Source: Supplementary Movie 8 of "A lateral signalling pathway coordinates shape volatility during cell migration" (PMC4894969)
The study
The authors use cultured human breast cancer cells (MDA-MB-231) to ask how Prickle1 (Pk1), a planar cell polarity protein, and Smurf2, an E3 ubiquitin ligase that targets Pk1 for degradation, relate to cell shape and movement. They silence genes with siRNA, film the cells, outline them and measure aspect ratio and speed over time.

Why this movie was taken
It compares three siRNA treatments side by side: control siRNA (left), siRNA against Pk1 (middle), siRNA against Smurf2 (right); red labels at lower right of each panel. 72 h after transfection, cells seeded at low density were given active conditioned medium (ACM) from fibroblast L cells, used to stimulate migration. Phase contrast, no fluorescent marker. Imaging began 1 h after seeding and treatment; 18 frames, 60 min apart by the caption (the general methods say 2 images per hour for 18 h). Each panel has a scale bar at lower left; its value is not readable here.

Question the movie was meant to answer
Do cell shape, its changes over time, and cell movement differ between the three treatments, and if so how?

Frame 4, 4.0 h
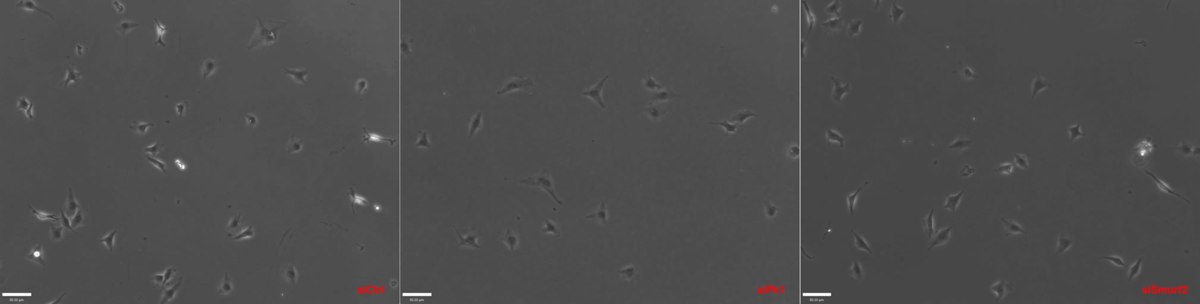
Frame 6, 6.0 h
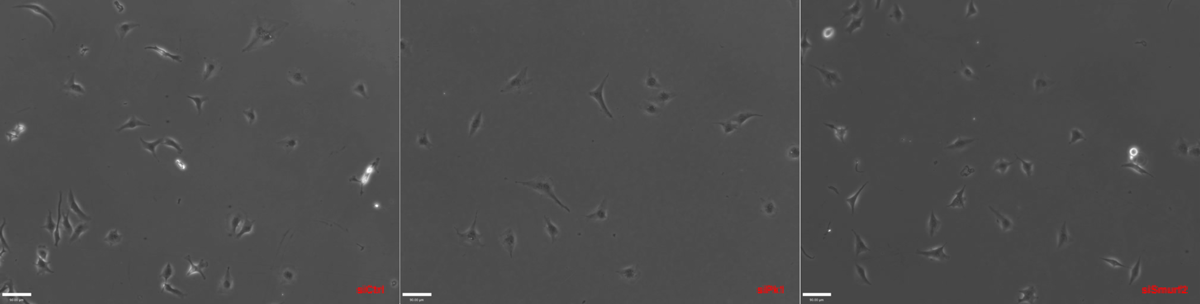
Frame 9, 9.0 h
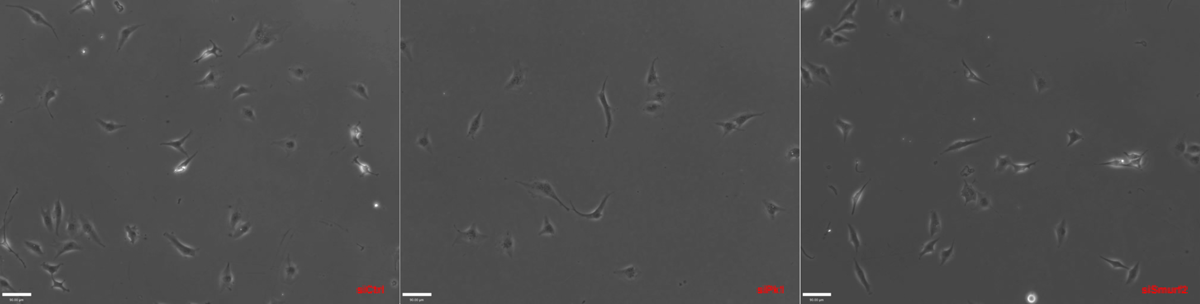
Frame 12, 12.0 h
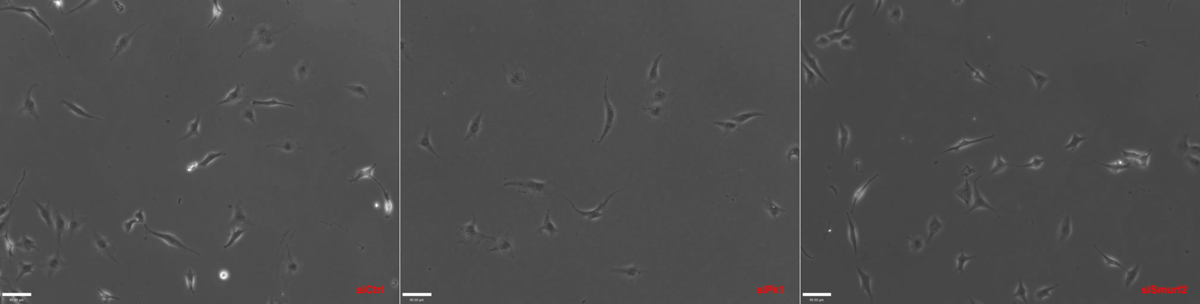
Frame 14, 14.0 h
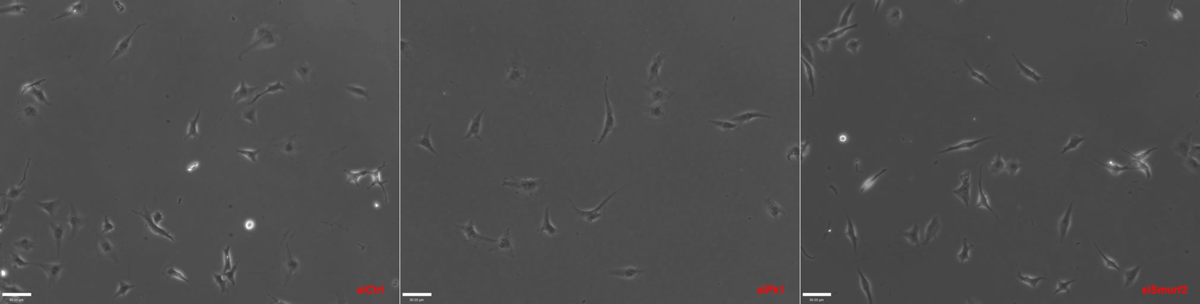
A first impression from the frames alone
Thick, refractile motile cells are missing after Pk1 depletion. After the initial bright rounded cells flatten, Pk1-depleted cells stay uniformly low in contrast and phase-dark until the edge cell changes near the end. Controls and Smurf2-depleted cells keep some thick bright cells at almost every time, and in controls these include fast movers. The notes stress outline and displacement rather than cell height. Inference: Pk1 loss may keep cells flatter and more strongly attached, which would fit low travel, slow rear release and scarce rounding as one adhesion state. Lower cell number and optical differences between wells are plain alternatives.

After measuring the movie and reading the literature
Pk1-silenced cells stay dim, slow and undivided
In the one film available, the roughly 16 cancer cells lacking Prickle1 settle within two hours into a dim, slow state with no bright or clearly dividing cell away from the field edge, whereas the control and Smurf2 fields show such cells in every frame; whether the cells are really thinner, and whether Prickle1 loss is the cause, was not measured.

What is missing comes first: no height, detachment, rescue or cell-cycle measurement exists for this experiment, there is no second Pk1 phase film, and the one decisive test I could run, brightness at matched speed, came out mixed.

The observation itself is real in this field. Once the round cells flatten, the Pk1 panel has almost no bright pixels until its right-edge cell changes at 16-18 h, while control and Smurf2 panels have them in every frame. Only 1 of 16 Pk1 tracks ever becomes bright, against 19 of 28 in control and 13 of 24 in Smurf2. The whole population is shifted: median peak 26 against 46 and 40, also for isolated cells (27, 45, 38). Saturated cells at 1 h and 18 h in the same panel, and equal dark contrast, argue against display or focus. Pk1 cells do brighten slightly with time, 23.6 to 30.9.

The bright control objects are a mixture: a nearly immobile object, a particle, probable mitoses and truly bright moving cells. The Pk1 field shows 0 divisions among about 16 cells through 17 h, against about 6-8 in control by eye; the chance of zero at the control rate is 1-5%. The edge cell at 18 h may be a first rounding.

Does Pk1 change height beyond speed? Control objects as slow as Pk1 cells are equally dim (26.7 vs 27.7, n=11, p=0.75), and 7 of these 11 are single dark cells. But they are smaller (220 vs 301 px), and the number is low. Slow Smurf2 (37.1, n=13) and slow DMEM cells (46.5, n=35) are brighter than Pk1; slow ACM cells trend the same way (39.9, n=11, p=0.10). Speed and brightness correlate in control only. Overall area is not larger in Pk1, though among dim objects it is slightly larger. Thus neither simple slowness nor a separate height effect is proved.

The likeliest account, about even odds, is that the film shows in phase contrast the static, spread, stable-adhesion cell already described in the paper, with absent mitotic rounding adding to the contrast. Stronger attachment is plausible from the paper's adhesion data but untested here. The text I read does not mention brightness, thickness or division; the supplement was read as text, and Figures 2, 3, 4 and 6 were not viewed. The nearest other paper opened links PRICKLE1 to ECT2 and adhesion turnover, not to height. What is left as new is a description of about 16 cells. Quantitative phase imaging and mitotic counts in several density-matched fields would settle it.

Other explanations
Percentages are for the main cause; parts can combine. 1) Pk1 loss lowers height independently of motility through stable adhesions (about 20%). For: slow Smurf2, DMEM and, as a trend, ACM cells are brighter; stable adhesions and lower Young's modulus in Fig. 5. Among dim objects Pk1 areas are somewhat larger than control (462 vs 380, 372 vs 325, 278 vs 267 px). Against: slow control cells are equally dim; all isolated objects show no larger area in Pk1 (460 vs 474, 370 vs 398, 275 vs 336 px; late frames 525 vs 503, 428 vs 398, 324 vs 344); raised RhoA and phospho-myosin do not by themselves predict flatness. Height and detachment untested. 2) Slowed proliferation, siRNA toxicity or a poor field (about 20% as main cause, likely a contributor). For: 0 divisions in about 16 cells; flat count 13-16; granular late cells; multi-lobed nuclear shadow in 1 of 1 Pk1 actin cell. Against: the whole distribution is dim, not only mitoses; no cell visibly lost. 3) Optics, focus, display scaling (about 6%). For: separate wells. Against: saturated cells in frames 1 and 18, equal dark contrast. 4) Density and collisions (about 4%). For: control has about twice the objects. Against: isolated objects still differ, 27 vs 45. 5) Debris and mitoses alone: rejected, since bright spread movers exist in control.

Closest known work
Nearest opened paper: PMC4894969 (source, opened). Same: Pk1-silenced MDA-MB-231 cells static, broad, with stable adhesions. Left as new: only the descriptive shift in phase brightness and the absence of divisions, in one field of about 16 cells. PMC6734648 (opened, passages): PRICKLE1 binds ECT2 and modulates Rac1 in MDA-MB-231 and is linked to adhesion disassembly through PHLDB2; no thickness phenotype in the passages read. Seen only as search openings, not opened: PMC7463699 (quantitative phase imaging of spreading fibroblasts and FAK; no Pk1), PMC3398657 (Rho-activating toxins raise HeLa attachment; different trigger), PMC12203836 (optical thickness and motility in MDA-MB-231; no Pk1).

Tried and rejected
A check gave no output and was replaced by a check. A check stopped with an error after the control panel; rerun in a check. Display compression, focus and density do not explain the gap. Larger overall spread area in Pk1 was tested at three thresholds and not found. A general speed-brightness coupling was tested and found only in control. The bright-object list could not separate mitosis from debris, so divisions were counted by eye. Noise boxes in a check hit cells and were discarded. Areas from confocal and TIRF movies were mis-segmented and are not used.

